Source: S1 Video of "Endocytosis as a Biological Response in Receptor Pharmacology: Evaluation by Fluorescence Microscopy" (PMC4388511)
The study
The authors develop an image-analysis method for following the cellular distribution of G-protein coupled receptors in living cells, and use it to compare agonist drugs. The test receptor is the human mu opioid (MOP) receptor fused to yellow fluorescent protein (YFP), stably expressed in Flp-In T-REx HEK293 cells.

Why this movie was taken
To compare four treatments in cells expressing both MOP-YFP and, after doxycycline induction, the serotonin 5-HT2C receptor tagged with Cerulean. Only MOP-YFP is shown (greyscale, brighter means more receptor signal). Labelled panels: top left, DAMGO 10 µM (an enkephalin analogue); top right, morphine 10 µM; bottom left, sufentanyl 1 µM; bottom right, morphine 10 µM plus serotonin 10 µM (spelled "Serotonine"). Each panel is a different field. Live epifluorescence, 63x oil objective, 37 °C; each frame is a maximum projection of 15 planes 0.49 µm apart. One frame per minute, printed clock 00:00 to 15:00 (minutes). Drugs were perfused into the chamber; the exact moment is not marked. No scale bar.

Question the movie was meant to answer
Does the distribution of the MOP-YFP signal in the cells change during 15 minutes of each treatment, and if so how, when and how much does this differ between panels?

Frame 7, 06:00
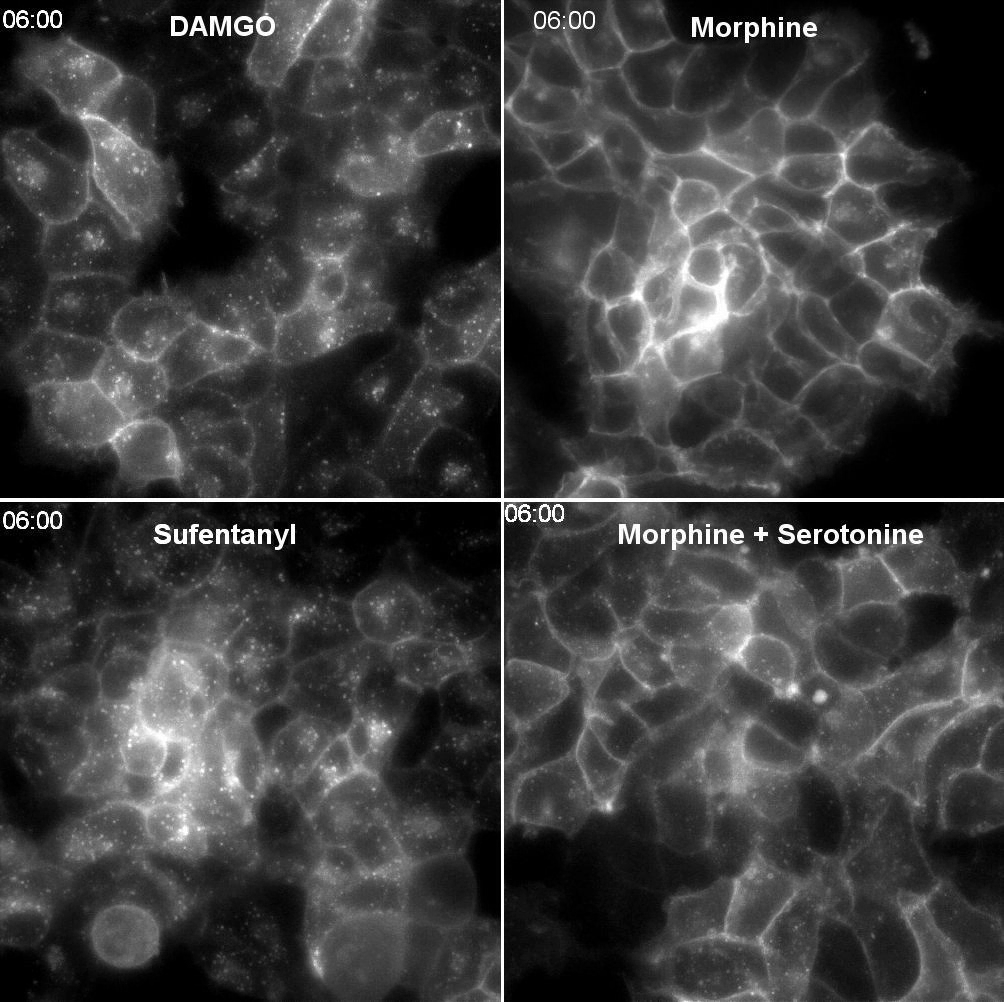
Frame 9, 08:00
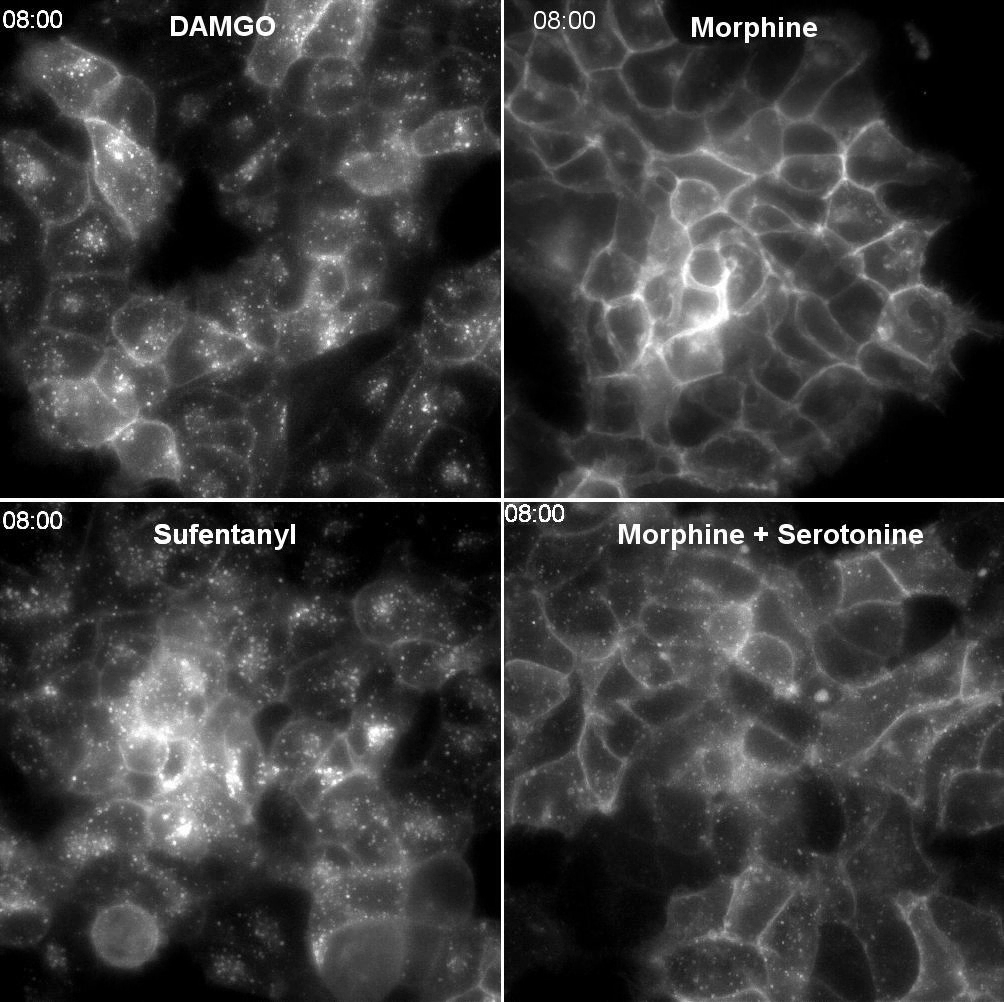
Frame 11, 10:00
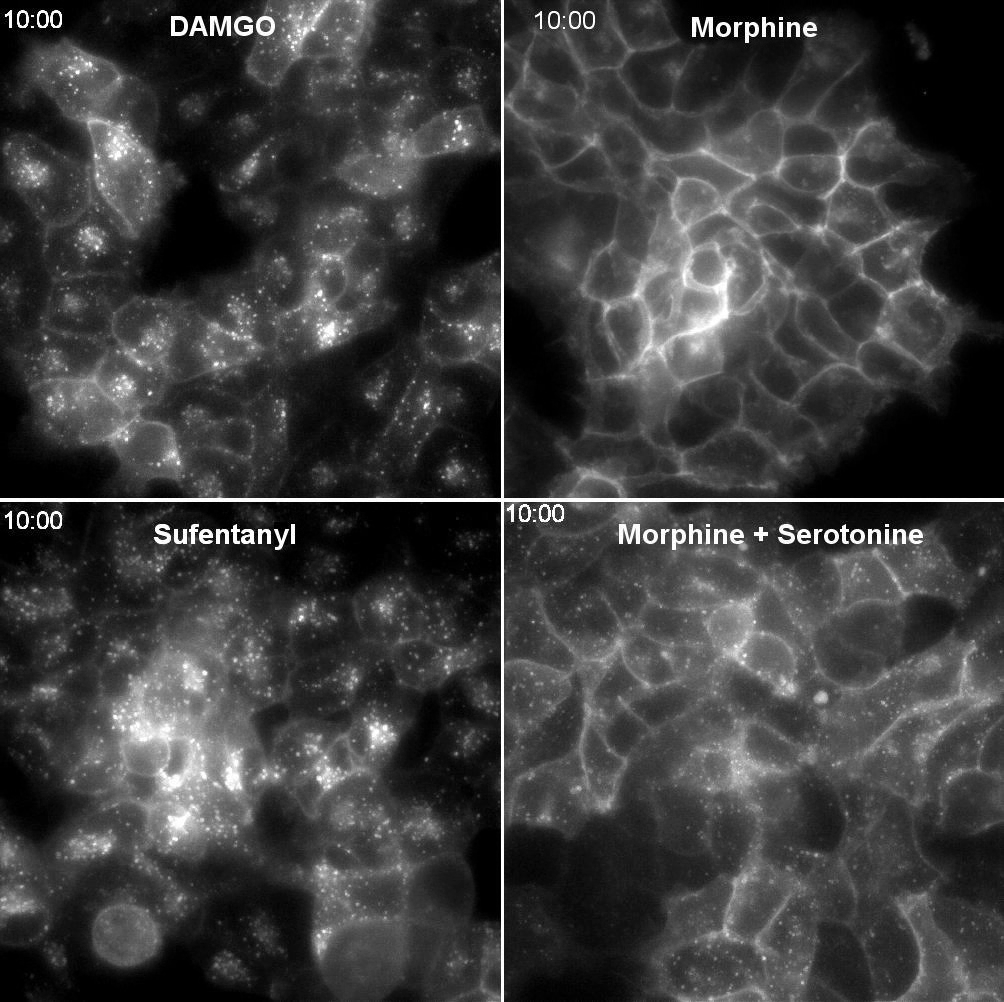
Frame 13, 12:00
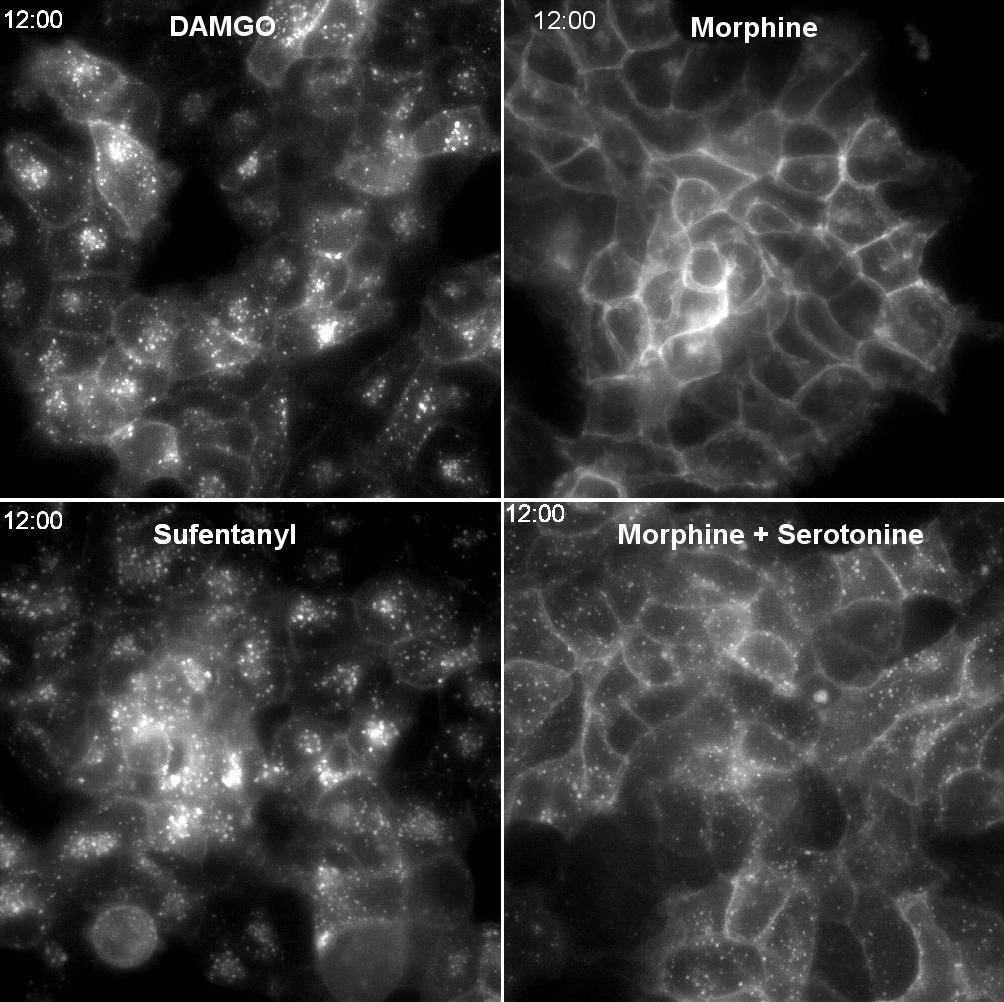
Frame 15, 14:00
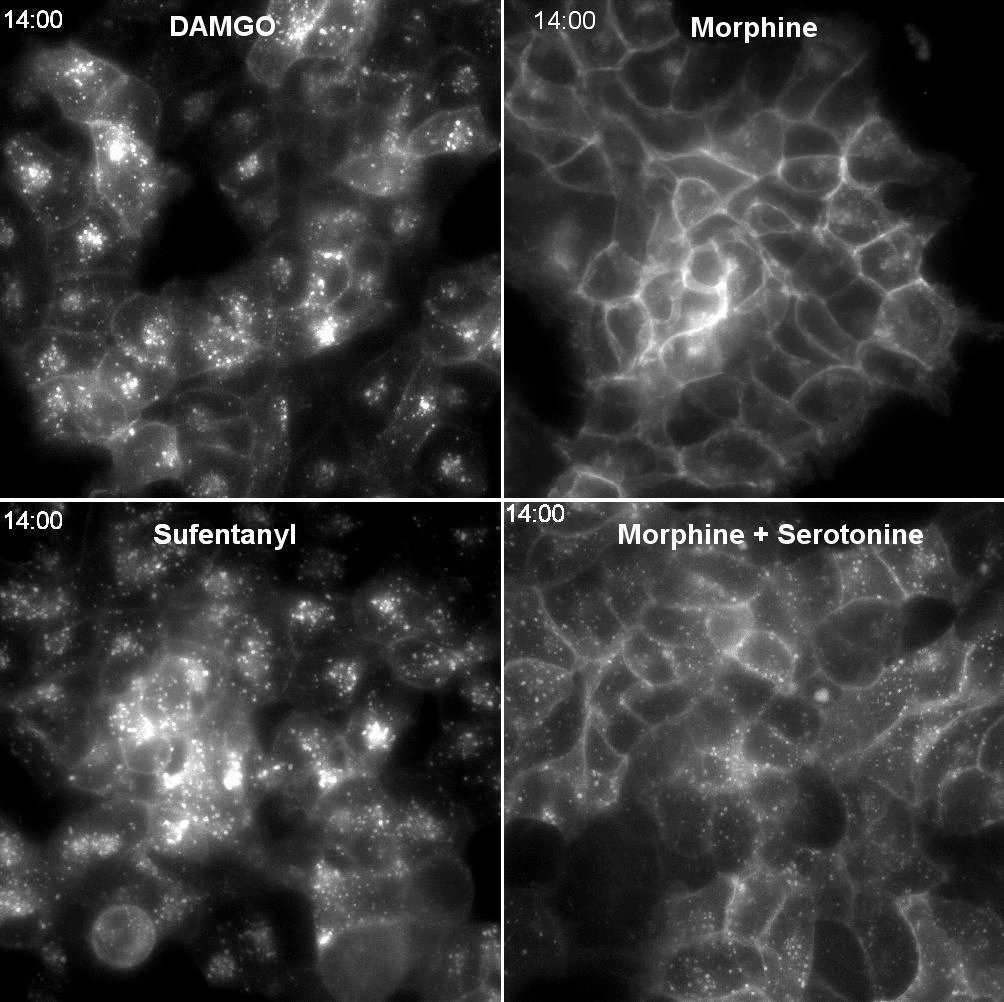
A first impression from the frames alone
Neighbouring cells given the same drugs differ strongly in internalization under morphine plus serotonin. Some cells, including the oval one near the bottom and the spread cells toward the right, become clearly punctate while others keep borders and few dots. Cells differ less in the DAMGO field. Inference: uneven induced 5-HT2C expression could set a threshold, making cell-to-cell variation a natural dose series; MOP density, cell height and focus are alternatives.

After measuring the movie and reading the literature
Cells vary modestly under morphine plus serotonin
In one field given morphine plus serotonin, all 45 interior cells measured gained receptor-filled spots but to different degrees, and the spread was not detectably larger than with two ordinary opioids, so the movie gives no specific sign that uneven serotonin receptor levels are responsible.

The test that the proposed mechanism needs, Cerulean against puncta in the same cells, cannot be run: this field has no Cerulean image. What can be checked is how much cells vary, and whether they vary more than with drugs that do not need the serotonin receptor.

Cells do vary. Endosome-like spots appear from about clock 05:00 (field count 115 to 712, against 112 to 180 with morphine alone). The oval cell and two of three spread cells checked rank at the 84th, 98th and 91st percentile; the third is average. The cell beside the oval and a domed pair rank lowest. Rankings persist between odd and even frames (rho 0.85, n=45) and counts exceed chance variation.

But this is a graded range, not responders and non-responders. Spots rose in 45 of 45 interior cells at three thresholds, and one cell smooth by eye is near the middle.

The claim that DAMGO cells differ less is not supported. Spread is 0.37 with morphine plus serotonin, 0.43 with DAMGO and 0.42 with sufentanyl (p=0.28 and 0.26). This is an absence of detectable difference, not proof of equality. Among brightness-matched cells at stricter thresholds, the variation beyond chance is nominally larger than with DAMGO (0.29 and 0.37 against 0.24 and 0.22), still below sufentanyl (0.39 and 0.49), with intervals spanning zero but wide. One field per drug cannot settle it.

On cause, everything is inference. Uneven Cerulean after doxycycline is visible in Figure 1, so the reader's premise is reasonable. Against a sharp receptor threshold are the near-universal response here, and puncta in nearly all cells in the 30-minute confocal image. Serotonin at 10 uM also sits on the falling limb of the paper's dose curve, so more receptor need not mean more endocytosis. Factors common to all agonists are simpler: spot gain tracks starting YFP and falls in dark-centred, sharp-rimmed cells in the three responding fields; a large blurred cell stays smooth under sufentanyl; and the stack spans about 7 um of cells the authors call about 10 um thick. Yet that geometry correlation is weak within matched cells in this field (rho -0.22, p=0.19), and injected spots were well recovered in the domed low cells, so it is not demonstrated.

The paper reports averages per cell only. The nearest single-cell work opened concerns the erythropoietin receptor. What is left is ordinary variation in one field: a caution about per-cell averages, not evidence for a serotonin receptor threshold.

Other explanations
1. Uneven induced 5-HT2C level sets the response (about 20% as main cause; may contribute). For: Fig 1 +DOX shows unequal Cerulean by eye; nominal excess over DAMGO at strict thresholds. Against: no detectable excess; 45 of 45 interior cells gain spots, so no sharp threshold; confocal Fig 2 at 30 min shows puncta in nearly all visible cells (by eye); 10 uM 5-HT lies on the falling limb of Fig 6B. Bright Cerulean cells in Fig 1 tend to be bright in YFP by eye, so the two are confounded.
2. MOP-YFP density (overlaps with the best explanation): rho 0.46 with the absolute detector, only 0.275 (p=0.07) with the relative one and -0.01 for the intensity fraction in MS; largely visibility.
3. Counting noise only: rejected (over-Poisson, split-half 0.85), although brightness-matched cells at threshold 0.02 are compatible with it (extra-Poisson CV 0.16 [-0.14, 0.26]).
4. Drift, bleaching or display scaling: act on a whole frame and cannot separate neighbours.
5. GRK, arrestin, PKC or cell-cycle differences: possible, untested (about 15-20% together with other biology).

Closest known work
Nearest opened: PMC4388511 (source) - same cells and drugs, averages only. PMC5659801 (opened, passages): live single-cell Epo receptor trafficking, rates differ by an order of magnitude between cells, attributed to uneven protein expression; same general phenomenon, different receptor, no second co-activated receptor. PMC7567791 (opened, passages): mu receptor internalization in HEK293 depends on GRK2/3, weak with morphine; no single-cell analysis in passages read. PMC9131125 (abstract only): variability in internalization by flow cytometry. The authors' 5-HT2A/morphine paper (their ref 4) was not found. Left as new: only a per-cell spread for morphine+5-HT in one field, of an ordinary kind.

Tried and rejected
First detector failed on a library argument, rewritten. Absolute and relative detectors, four thresholds, brightness matching, border cells, 48-px tiles and an intensity-weighted fraction (CV MS 0.49, DAMGO 0.78, sufentanyl 0.69) were tried. Unmatched cells put MS extra-Poisson spread below both opioids at all four thresholds (0.22-0.38 versus 0.45-0.51 and 0.40-0.55), but DAMGO outlines 46 and 48 are mostly gaps and inflate its figure; matching removes them and the MS-DAMGO order then reverses at thresholds 0.03-0.04. My earlier statement that the order survives matching is therefore withdrawn. Tile CV: MS within 0.03 of DAMGO, below sufentanyl. Starting texture as a focus proxy correlated negatively with gain (confounded with brightness). Density/context search gave nothing relevant.

